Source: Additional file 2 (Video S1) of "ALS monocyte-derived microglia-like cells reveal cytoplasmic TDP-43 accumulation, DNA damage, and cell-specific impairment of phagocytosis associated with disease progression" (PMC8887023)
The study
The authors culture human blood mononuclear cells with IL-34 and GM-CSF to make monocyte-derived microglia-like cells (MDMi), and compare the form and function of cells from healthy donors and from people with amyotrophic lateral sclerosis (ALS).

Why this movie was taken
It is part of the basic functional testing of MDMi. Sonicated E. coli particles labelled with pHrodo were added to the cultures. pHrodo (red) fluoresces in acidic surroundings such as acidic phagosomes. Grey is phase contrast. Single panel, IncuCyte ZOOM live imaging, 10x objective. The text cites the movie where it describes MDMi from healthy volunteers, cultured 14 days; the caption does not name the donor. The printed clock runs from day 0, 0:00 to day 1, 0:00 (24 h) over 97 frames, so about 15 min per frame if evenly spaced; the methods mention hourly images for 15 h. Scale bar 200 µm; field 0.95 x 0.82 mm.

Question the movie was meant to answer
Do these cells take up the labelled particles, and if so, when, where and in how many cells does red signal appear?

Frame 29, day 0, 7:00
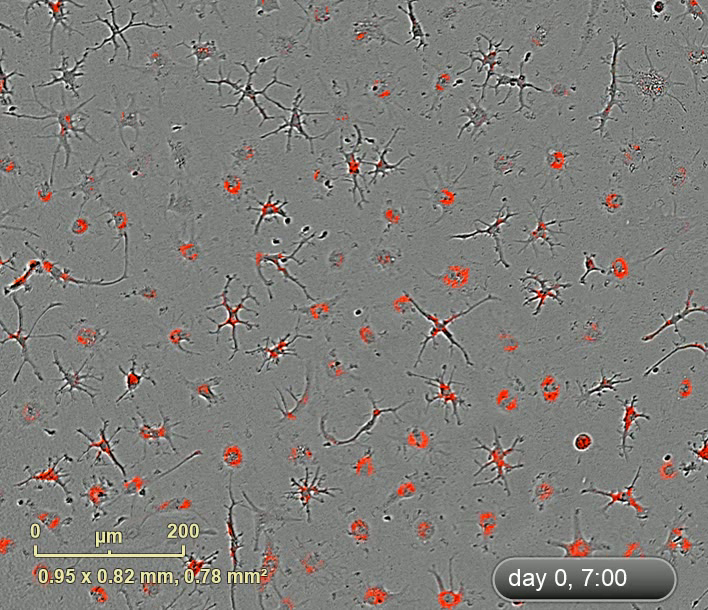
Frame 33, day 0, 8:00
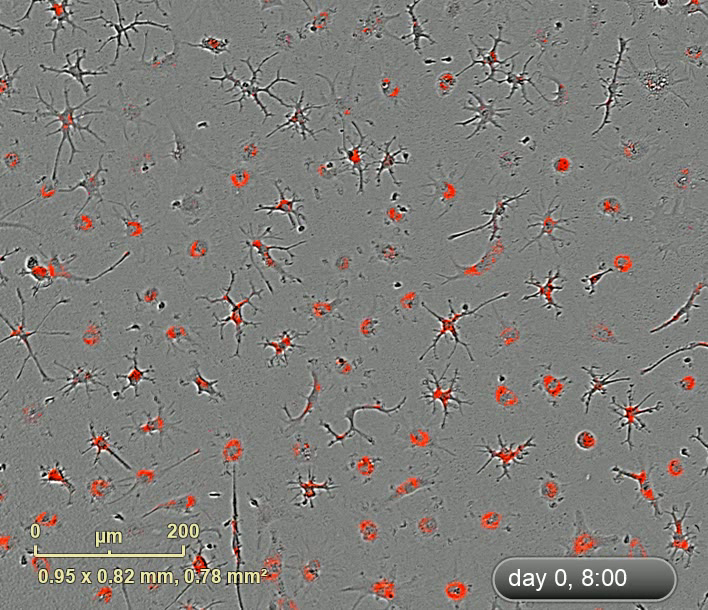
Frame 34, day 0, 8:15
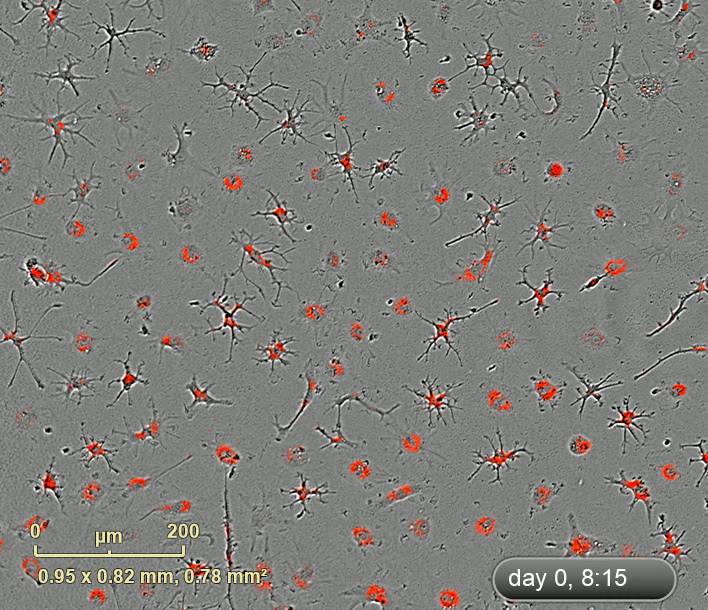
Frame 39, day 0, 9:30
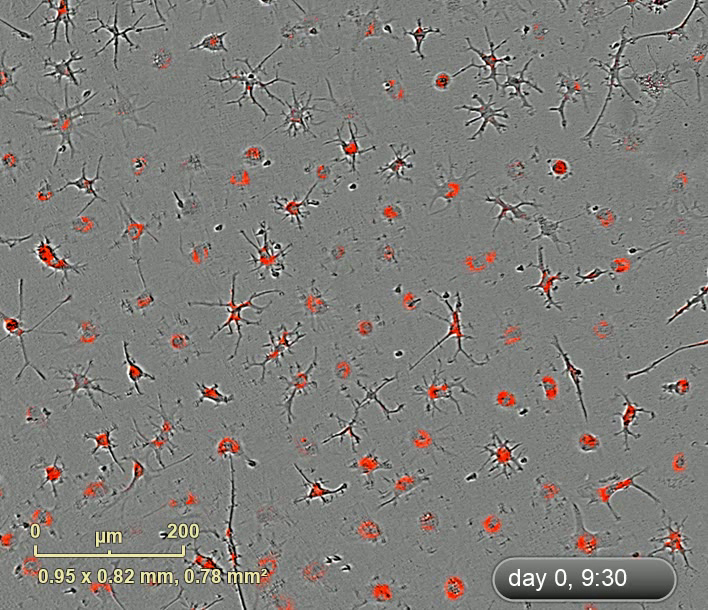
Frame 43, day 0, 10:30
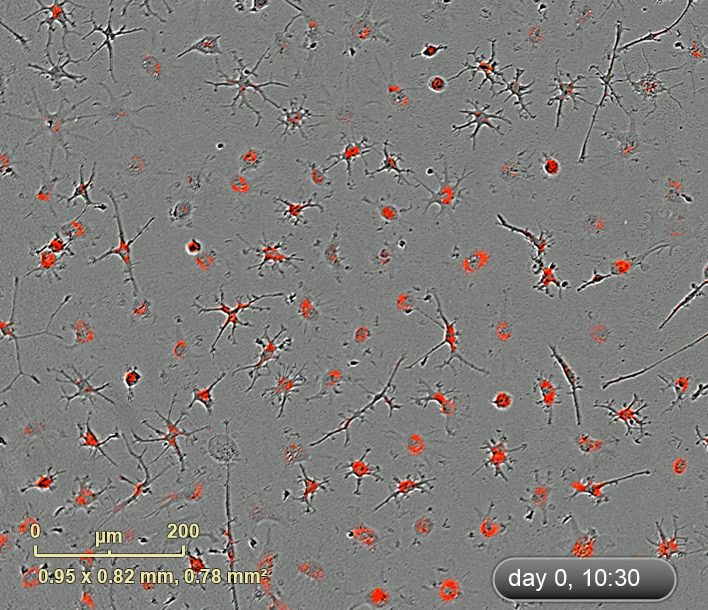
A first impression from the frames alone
A rounded, loaded cell re-spreads and stays weakly labelled even after it becomes compact and branched. Frames: the sphere is strongly labelled for about two hours, spreads by 10:30, dims by 11:00-12:00, forms a thin strip and then a many-armed star. At 19:15-24 h it is more compact but still dim. Thinning alone should have reversed on contraction. Inference: a living cell may have degraded, exported or de-acidified its cargo, unlike the cells that go dark as remnants. This is a possible recovery route after overload.

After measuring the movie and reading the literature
Rounded loaded cell re-spreads and stays dimmer
One well-loaded immune cell balls up, flattens again and ends the day branched with about two fifths of its earlier displayed red signal, but of three cells seen to re-spread after balling up only this one dimmed as it spread, and many cells fade over the day, so no special recovery from overload is shown.

The tests that could decide why the signal fell cannot be run on this movie: there is no raw fluorescence, second dye, pH probe or depth. The one available test of a link between re-spreading and loss came out against it: of three cells seen to ball up and spread again, one (the target) dimmed as it spread.

The target's story is real. It is flat and faint at 2-3 h, draws in and reddens by 5 h, is a phase-bright ball at about 6:30-8 h, spreads from about 10:15, lies almost invisible at 11-12 h, then becomes a strip, a star and a compact branched cell at 24 h. It keeps its identity and stays active.

Summed over the whole cell, red falls from 19.6k in the ball to 3.5k when flattest, then returns to 7-9k as the arms shorten. Thinning did therefore reverse in part, which the first reader thought it had not. The end level is still about 38% of the ball, and its red pixels are less than half as bright, while six compact neighbours I picked remain bright. A lasting fall in displayed signal is the best reading.

That fall is not special. The field loses about 41% of displayed red from its plateau. Of 33 other well-loaded tracked cells, 8 end below half of their peak and 3 at or below 0.35; the target is at 0.32. Two strong decliners fade while staying round. The other two re-spreading balls behaved differently: one rose from 16k to 24k on flattening, the other kept 13-15k for about six hours and then fell as it branched. The first of these also shows that the overlay can under-read dense balls, so sums compared between shapes are approximate.

Digestion is a reasonable cause, since pHrodo signal in microglia is expected to fall as cargo is degraded (PMC12274743), and an E. coli IncuCyte assay is biphasic over 24 h (PMC5012892). Bleaching, de-acidification and export are not separated; a methods guide gives the same warning. No red material was seen leaving, but it would go dark outside.

The source paper uses the movie to show uptake. Figs 1e,f and 6 plot red area for 12-15 h; the supplement was read as text only, since its images would not open. I found no mention of balling, re-spreading or late dimming. What remains new is small: a ball stage can be reversible, in three cells of one movie.

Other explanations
1. Display/geometry alone (about 15%). For: 2x rebound; strong two-way shape effect in another cell; top-hat subtraction in Methods. Against: ball and final compact form have similar red areas (235 vs 175 px) but 83 vs 37 brightness; six chosen compact neighbours stay at 64-84.
2. Photobleaching as sole cause (about 5%). For: field-wide fall of about 41%. Against: late/peak runs from 0.23 to 0.91 among 33 cells in one field; the target loses most of it within about 3 h.
3. Export/lysosomal exocytosis (about 5%). For: quick fall; a dark body beside the cell at frame 42. Against: such bodies are common; no extra red from 24 to 30 px, but expelled pHrodo would be dark, so this is a weak test.
4. Transfer to the touching neighbour (about 2%). Against: the fall begins by frame 44 before clear contact. The neighbour's signal was not measured.
5. Another cell replaced it (about 3%). Against: close frames 42-57.
6. A specific recovery route after overload, triggered by rounding or re-spreading. Against: 1 of 3 re-spreading balls dims while spreading; two of the strongest decliners (tracks 0 and 3) stay round and compact while fading, 26k to about 6k and 23k to about 9k, with no re-spreading; tracks 2, 5 and 7 fade to about half or less with no phase-bright ball in the sampled tiles.

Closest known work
Nearest: PMC12274743 (opened): protocol with primary mouse microglia, pHrodo synaptosomes, confocal; pHrodo signal is expected to decrease over hours through cargo degradation, with a warning on focus. Same: living microglia lose pHrodo cargo signal. Differs: cargo, washout, species. Left as new: only the sequence ball, re-spread, dim, branched in one human cell.
PMC5012892 (opened): IncuCyte ZOOM with pHrodo E. coli in mouse macrophages for 24 h; E. coli signal is biphasic with peaks at 4 and 24 h, which implies a fall between; top-hat radius 20 um. Population curves only. Differs: this field shows no second rise.
PMC7984381 (opened): guide; phagosome resolution and return to homeostasis; bleaching, leakage and focus can mimic pH change.
PMC6427835 (opened): amoeboid versus branched microglia and Galectin-3; no cargo loss in one followed cell in the passages read.
PMC13125305 (opened): lysosomal digestion and phagosome resolution in microglia; different cargo.
PMC3430864 (not opened, listing only): non-lytic expulsion from macrophages; not shown here.

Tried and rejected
My own earlier statement that the lower-left neighbour dimmed without a ball stage was wrong: it was a brief phase-bright ball at frames 21-25. Also rejected: replacement by another cell; pure thinning (not fully excluded); a red deposit nearby. Clipping: R-G rises as B falls to near 0, like an alpha blend; the sphere is near the top, so clipping would understate its loss. But a check shows dense balls can under-read, so sums across shapes are approximate. Limits: the three-cell count comes from 33 tracked cells sampled at 16 time points plus the target, so short ball stages could be missed; some tracks merge with neighbours late (e.g. tracks 2, 6, 19, 20, 31); the target's automated track broke and hand-placed centres were used; the frame-94 centre was off. The sphere-free status of tracks 2, 5 and 7 is by sampled tiles only. A check's pixel printout missed the cell and was not used.

